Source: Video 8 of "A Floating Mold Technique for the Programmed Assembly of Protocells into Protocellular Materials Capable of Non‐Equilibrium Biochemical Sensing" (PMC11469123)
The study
The authors link synthetic protocells (proteinosomes: water-filled capsules with a protein–polymer membrane; no living cells) into sheets called protocellular materials (PCMs), using a floating PTFE mold, and test how enzyme-loaded PCMs respond to chemicals in their surroundings.

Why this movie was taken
It is one of the single-substrate experiments. The 16 discs are PCMs 2 mm in diameter in a 4 x 4 array, labelled x1–x4 (left to right) and y1–y4 (top to bottom). Each is a 1:1 mix of unlabelled protocells holding glucose oxidase or horseradish peroxidase. The oxidase uses glucose to make hydrogen peroxide; the peroxidase uses that to turn o-phenylenediamine (o-PD) into fluorescent 2,3-diaminophenazine. The solution already contains glucose; o-PD is supplied from an injection point left of the array. Fluorescence microscopy (excitation 480 nm, emission 510 nm), with product fluorescence in false colour; the colour key is not visible in the frames checked, but blue is presumably low and red to white high. Scale bar 2 mm. Frame interval not known.

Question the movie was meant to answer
How does product fluorescence in each PCM change over time and with position in the array when only o-PD has to diffuse in?

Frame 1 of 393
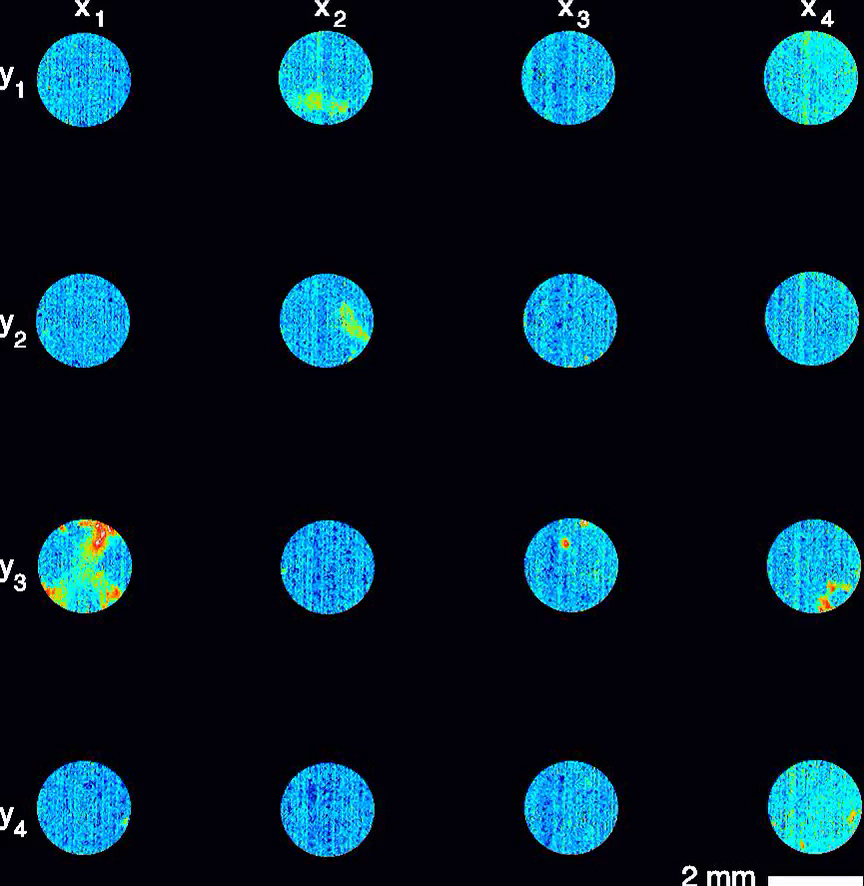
Each disc is a sheet of linked proteinosomes, a non-living tissue mimic in which two kinds of capsule share one reaction. Glucose oxidase protocells use glucose and dissolved oxygen to make hydrogen peroxide, which must cross their protein–polymer membranes to reach peroxidase protocells; these use it to oxidise o-PD to fluorescent 2,3-diaminophenazine. Mixed 1:1, the partners lie close together, so peroxide has only a short way to travel. With glucose already everywhere, every PCM can probably make peroxide from the outset, leaving o-PD as the missing input. The experiment therefore asks whether its spread from beyond column x1 sets when and how strongly each PCM responds.

At present the cascade shows no organised output: most discs sit at a low, noisy baseline, with no decline from x1 to x4. Discs x4y1 and x4y4, in the column farthest from the source, are slightly raised overall, which argues against o-PD arrival as the cause. Strong patches in x1y3 and smaller ones in x2y1, x2y2, x3y3 and x4y3 are more likely folded or thicker material, or background fluorescence. Early product in x1y3, in the nearest column, remains possible; only a later rise above this starting signal would show turnover.

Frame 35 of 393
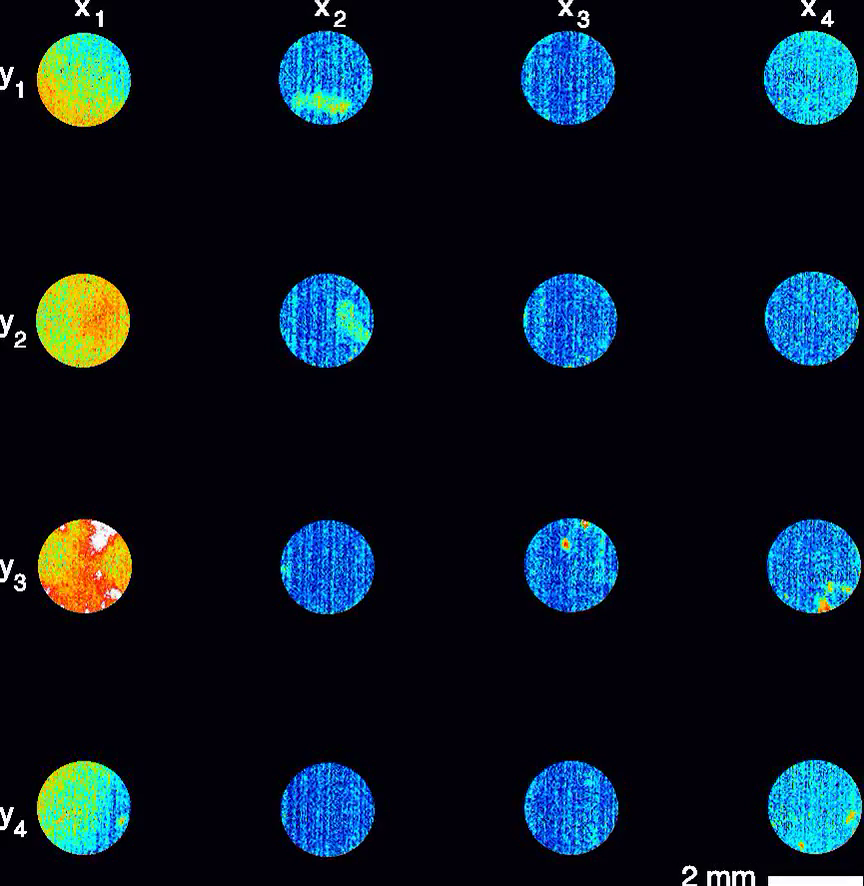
O-PD has reached the nearest column, and its PCMs have switched on the cascade, with peroxidase now turning o-PD into fluorescent product using peroxide from the glucose oxidase protocells. Discs x1y2 and x1y3 respond first; x1y1 and x1y4 follow, brightening from the side facing the array's middle rows and the source. That order and direction fit o-PD spreading from a point roughly level with y2–y3. In x1y2 the rise starts on the source side, then slows as the strongest signal settles on the far side. Entry of o-PD therefore sets the start, while local enzyme density, peroxide supply or product retention probably shapes the later pattern.

Columns x2–x4 stay at baseline, probably because o-PD must cross several millimetres and x1 consumes some of it. Their unchanging patches support background or thicker material. The x1y3 patches, however, intensify along with the rest of that disc, so turnover now adds to the starting signal, perhaps most where protocells are denser.

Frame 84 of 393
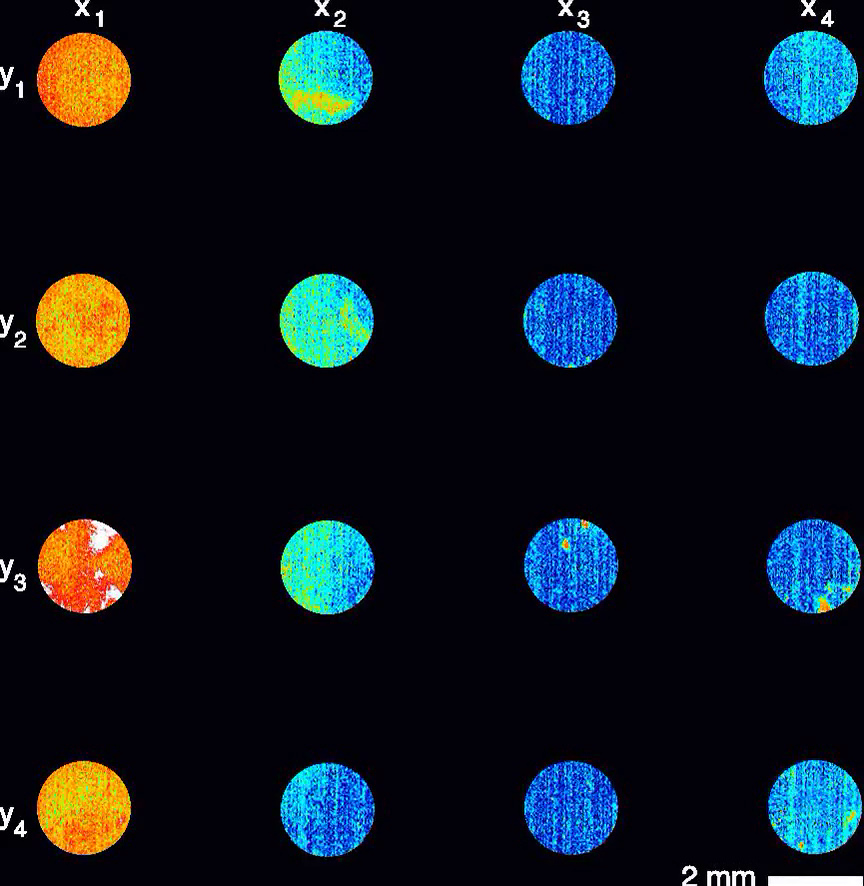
The cascade has now switched on in the second column, as o-PD gets past x1 and meets protocells that can already make peroxide. Discs x2y2 and x2y3 respond first, x2y1 later, and x2y4 is only beginning on its source-facing side. In x2y3 product appears at the edge nearest the source and spreads inward, leaving the far edge low, so o-PD delivery still limits output there. The patch in x2y1 strengthens with its surroundings, which fits extra reacting material added to a starting signal.

In x1, the late starters x1y1 and x1y4 catch up and their internal gradients fade, while x1y2 and x1y3 rise only slowly. With o-PD now throughout these discs, peroxide supply (perhaps oxygen-limited) or product loss to the solution probably caps the signal. Product leaking from x1 could also contribute to the x2 rise; fluorescence alone cannot separate this from local synthesis. Columns x3 and x4 remain at baseline.

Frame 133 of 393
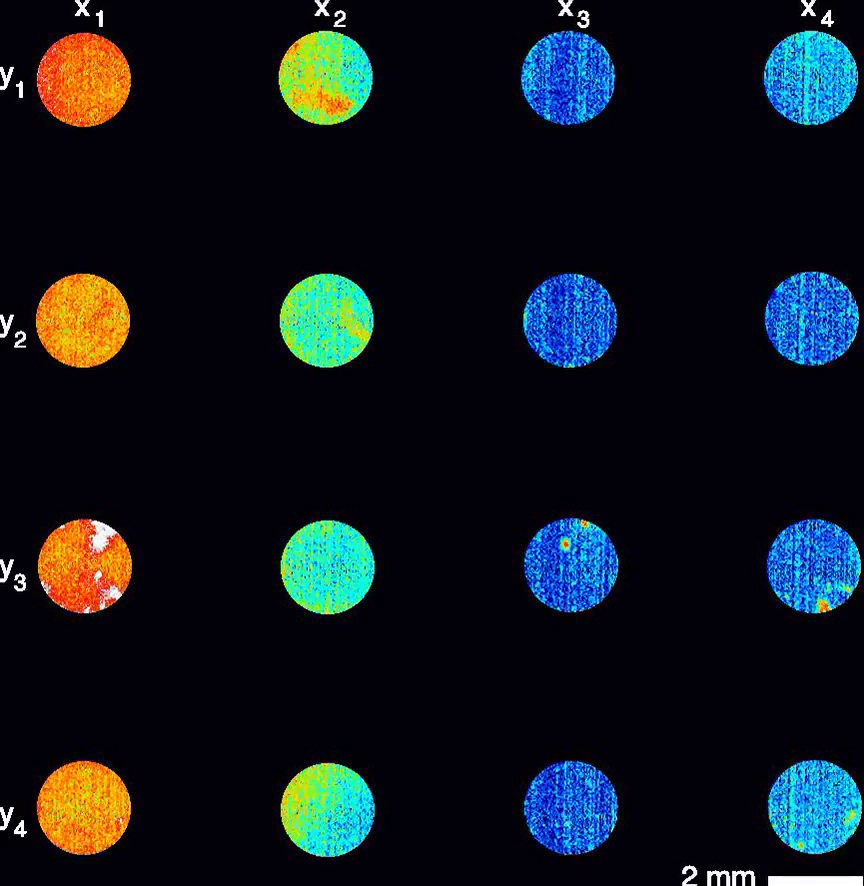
The o-PD front is crossing the second column, and its two outer PCMs now gain most product. Disc x2y4 changes most: product appears on the side facing the source and the middle rows, then spreads toward the opposite edge, as expected if o-PD enters from that direction. Disc x2y1 strengthens the same way, and in both the far side is active but still well behind, so delivery across the disc still limits output. In x2y3 the far edge keeps gaining and the internal gradient roughly halves.

Discs x2y2 and x2y3 rise more slowly than before while still well below x1, and the later x2y1 and source-facing x2y4 become brighter than they are. Arrival order therefore does not set output. Perhaps x1 leaves the middle rows less o-PD, or late discs had stored more peroxide; differences in enzyme loading are also possible. In x1, x1y1 gains most and x1y4 slightly, while x1y3 has stopped rising.

Columns x3 and x4 stay at baseline, consistent with diffusion slowing over distance plus upstream consumption.

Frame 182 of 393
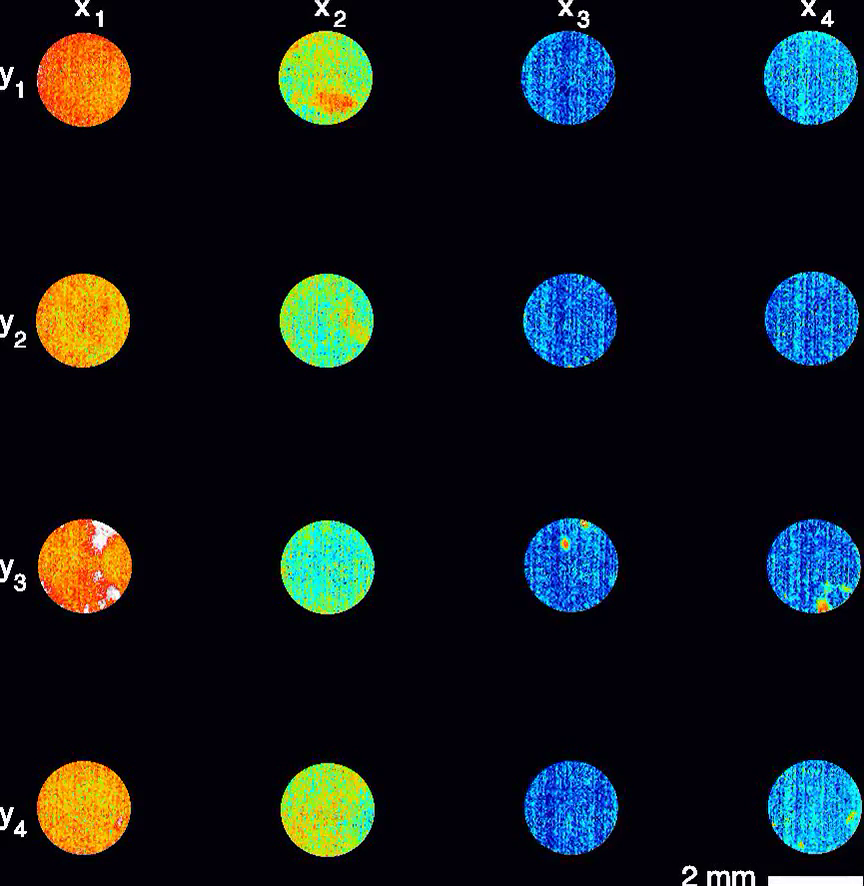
The second column fills in while the first passes its peak. In x2y4, product keeps spreading toward the side away from the source, quickly at first and then slowly, until only a narrow far rim remains lower. In x2y1 the far side also fills in, but the source-facing side, which reacted first, now loses signal, so the early end of this disc fades while its late end still gains. The first-reached corner of x2y4 has stopped rising too.

Discs x2y2 and x2y3 gain only a little and stay dimmer than the later outer discs, so their lower output is not just a brief lag. All four x1 discs end slightly lower, and the brightest patches of x1y3 shrink. Synthesis there is probably outpaced by product escape, bleaching or further oxidation.

Column x4 remains at baseline. In x3, averaging over successive frames shows a very faint rise at the source-facing edge of x3y2, so a first trickle of o-PD past x2 is possible, although single frames do not resolve it. The rest of x3 stays at baseline, probably through dilution over distance and consumption upstream.

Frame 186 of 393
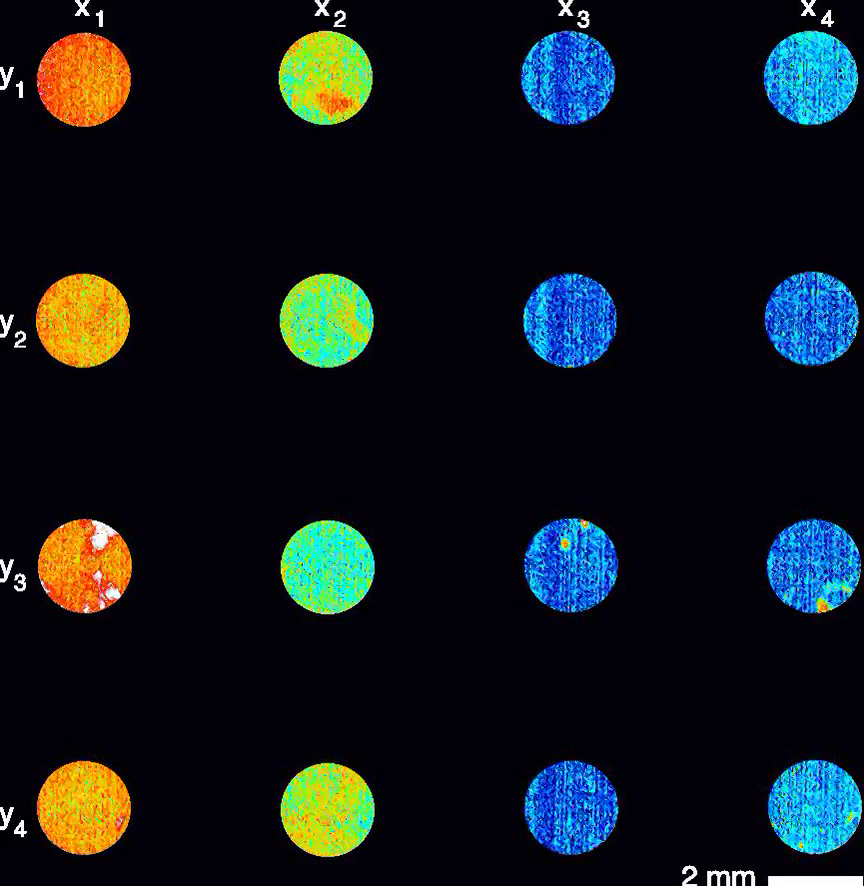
The array holds its state over this short interval: no PCM gains or loses product beyond the frame-to-frame flicker. Column x1 shows no resolvable change, and in x2 the outer discs x2y1 and x2y4 remain brighter than x2y2 and x2y3, with x2y4 still lowest along its far rim. Any further o-PD delivery, product build-up or loss is therefore too slow to detect here. A steady signal does not mean that the enzymes have stopped, since continued synthesis could be balanced by product loss.

Column x4 gives no detectable output. The source-facing part of x3y2 looks slightly raised, where arriving o-PD would act first. In one frame this is no larger than the shifting column-wise camera noise, but averaged over neighbouring frames that edge stands a little above its earlier level while x4y2 does not, so a weak start there is likely. The fixed spots in x3y3 and x4y3 do not grow over these frames.

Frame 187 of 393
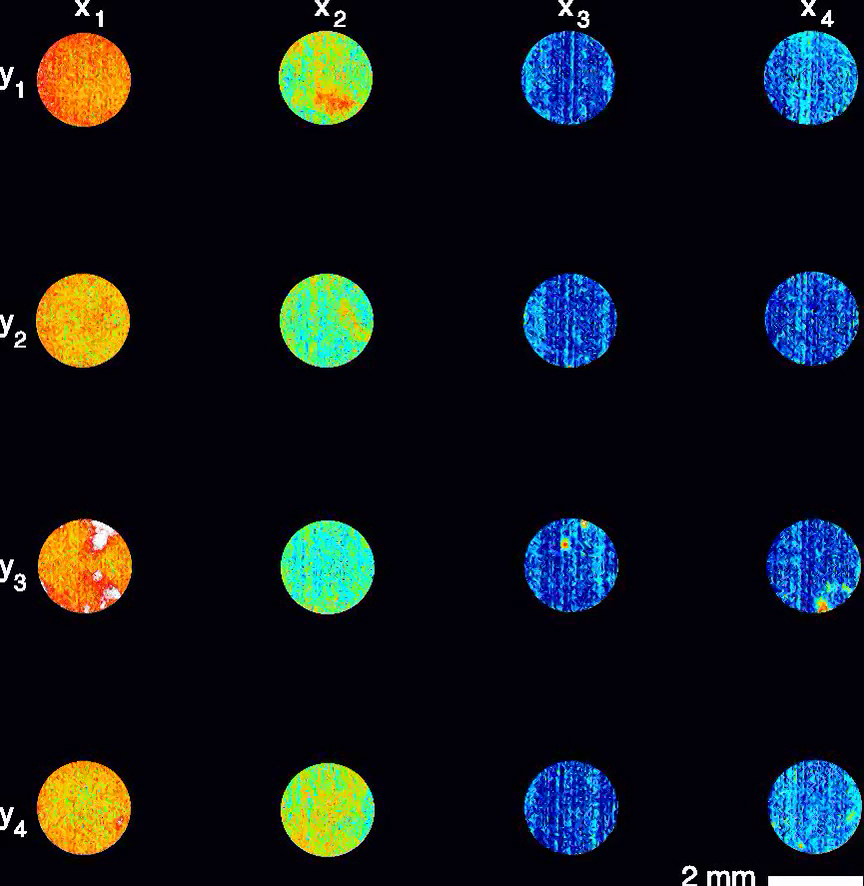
The PCMs show no resolvable change in cascade output over this single frame. Reacting and non-reacting discs alike look dimmer, and a dip shared by x1, x2 and the unresponsive x4 points to illumination or camera offset rather than product loss. The level of x1, the weaker x2y2 and x2y3, and the low far rim of x2y4 all persist, so o-PD delivery, synthesis and product escape are either near balance or changing too slowly to see.

In x3, the source-facing margin of x3y2 is again slightly raised, while most other bands in x3 and x4 have moved and line up between discs, as camera noise does. Its persistence supports a first trickle of o-PD past x2. However, x3y2 also gains a band on its far side, where o-PD should arrive last, so a single frame cannot show how far the response reaches. A sustained rise spreading inward from the near edge would be the clearest sign that its peroxidase protocells are turning over.

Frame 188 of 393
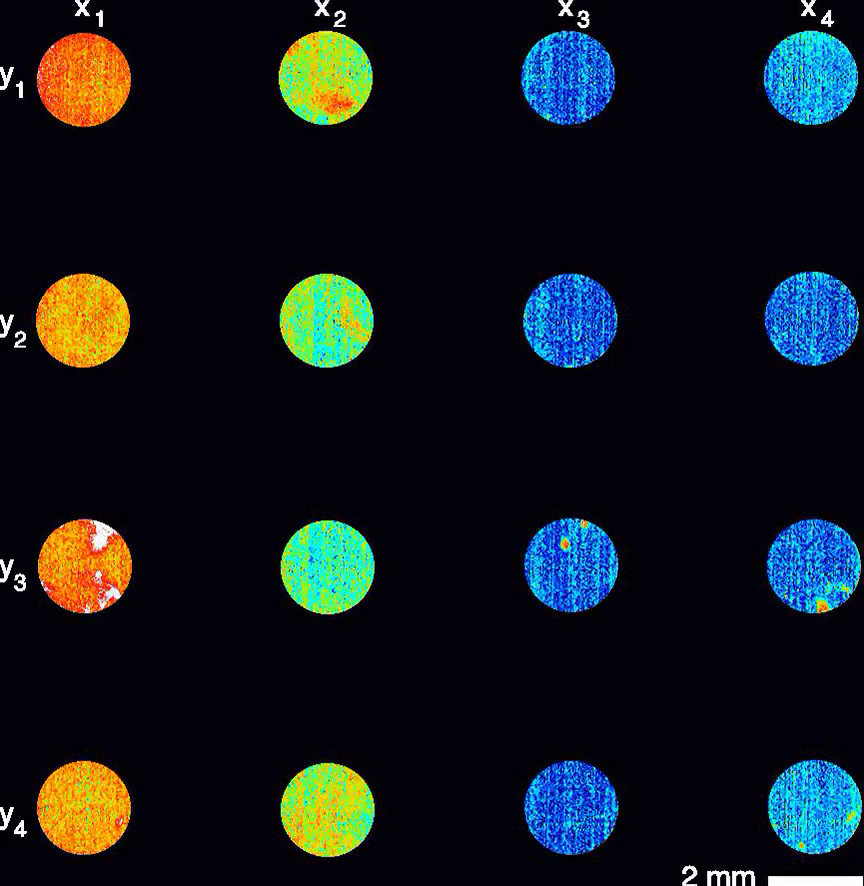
The PCMs show no resolvable change in cascade output. Reacting x1 and x2 discs and unresponsive x4 discs all look brighter, undoing the previous dip. A shift shared by discs with and without turnover supports illumination or camera offset, since new synthesis should follow o-PD and so favour discs nearer the source. The level of x1, the dimmer x2y2 and x2y3, and the lower far side of x2y4 all persist; any net gain or loss is too slow to see in one frame.

In x3y2, the far-side band has largely faded while the source-facing side stays faintly raised, as a first trickle of o-PD past x2 would predict. The near edges of the x3 discs line up, and x3y1 has had a brighter near edge since the start of the movie, so column-wise camera noise contributes; the evidence rests on the rise lasting across frames, not on this one. The fixed spots in x3y3 and x4y3 do not spread, so they give no sign of local peroxidase turnover.

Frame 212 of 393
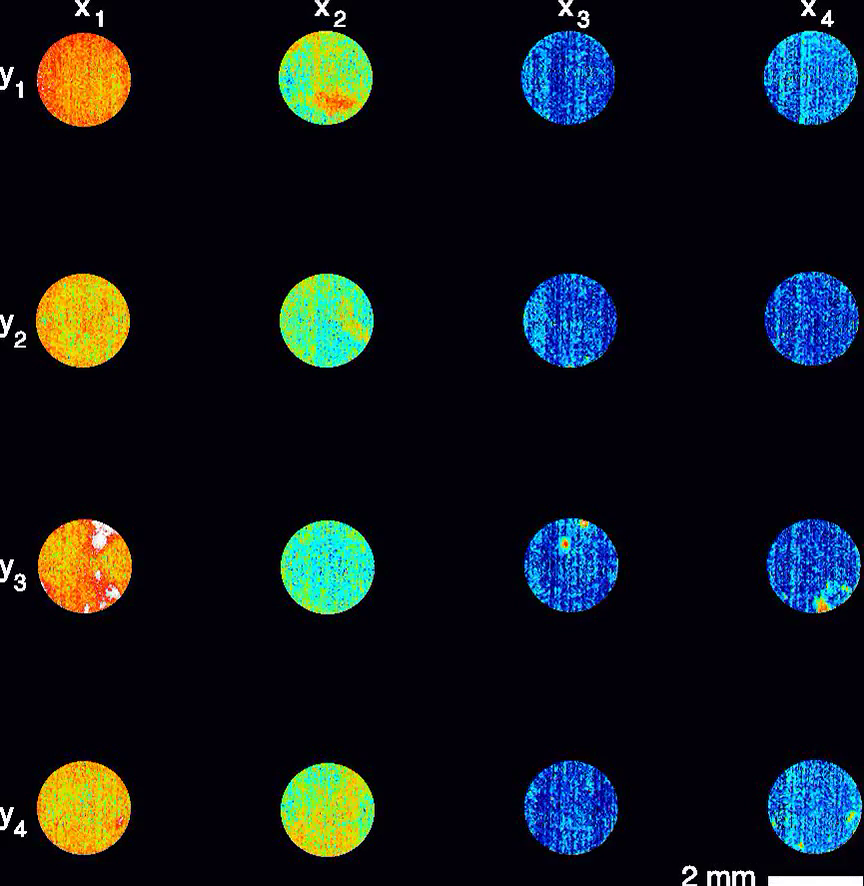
The first-reached protocells are now losing product while late-reached ones still gain it, most clearly within x2y4. There the far side fills in and becomes the stronger side, while the corner facing the source and the middle rows, which reacted first, fades, so the internal gradient turns over. Disc x2y1 shows a milder version: its near side drops as its far side rises. Discs x2y2 and x2y3 barely change.

In x1 all four discs decline slowly and the brightest areas of x1y3 shrink. The last frame exaggerates this, because unresponsive x4 discs dim too, but the decline in x1 begins before that dip. Escape of diaminophenazine, bleaching, or further oxidation could each explain it, together with falling synthesis as o-PD or peroxide runs down.

The source-facing side of x3y2 stays raised and stands out more, even when the rest of the disc dims, and x4y2 shows no such band. This fits early peroxidase turnover on a trickle of o-PD, although column-wise camera noise still blurs how far it reaches. Column x4 remains at baseline.

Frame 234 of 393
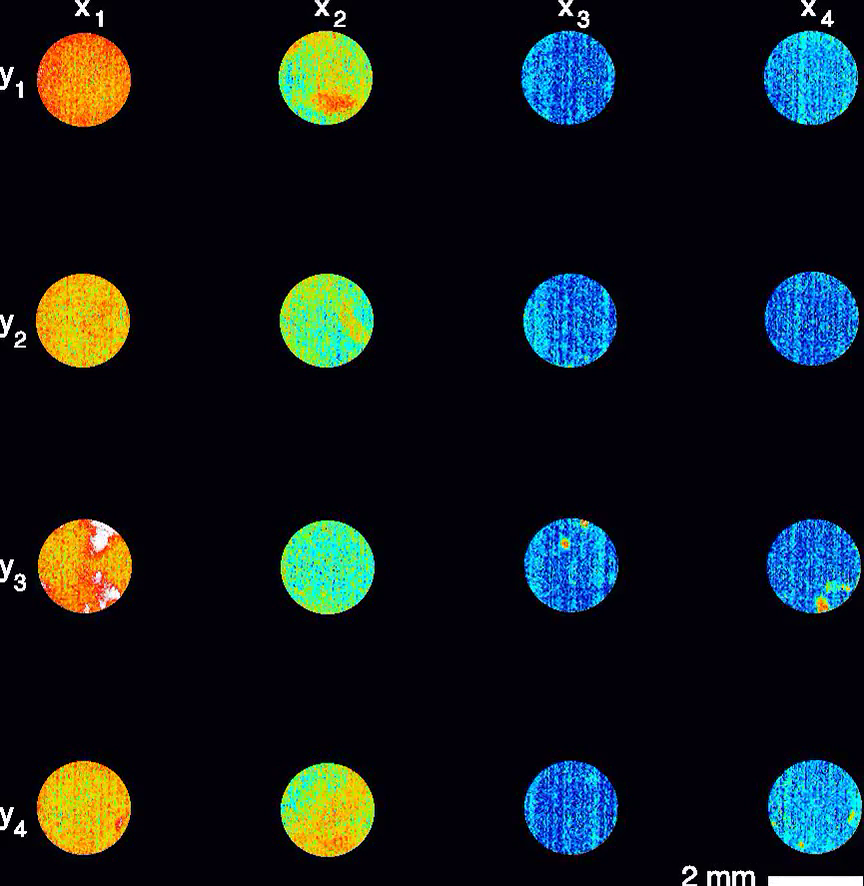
The late outer disc x2y4 keeps shifting its product toward the late-reached side. The strongest signal now lies toward the outer edge away from the source and still grows, while the side that reacted first continues to fade, so the disc as a whole is close to its maximum. o-PD entry alone would favour the near side. Product is therefore being lost or replaced more slowly where the reaction began, and late-reached protocells may also make or keep more, perhaps from peroxide stored before o-PD arrived; uneven enzyme loading could add to this. Discs x2y2 and x2y3 barely change, and x1 keeps declining slowly, at about the same pace as before.

In x3y2, the source-facing side rises further through the dips and recoveries shared with x4, supporting weak peroxidase turnover there. It has not clearly spread inward; the new far-side band lines up across x3 discs, as column-wise camera noise would. The near edge of x3y3 also begins to rise slightly when frames are averaged. The x4 discs stay at baseline, though the bright patch in x4y3 strengthens without any rise around it; this could be dye collecting there, but its cause is unknown.

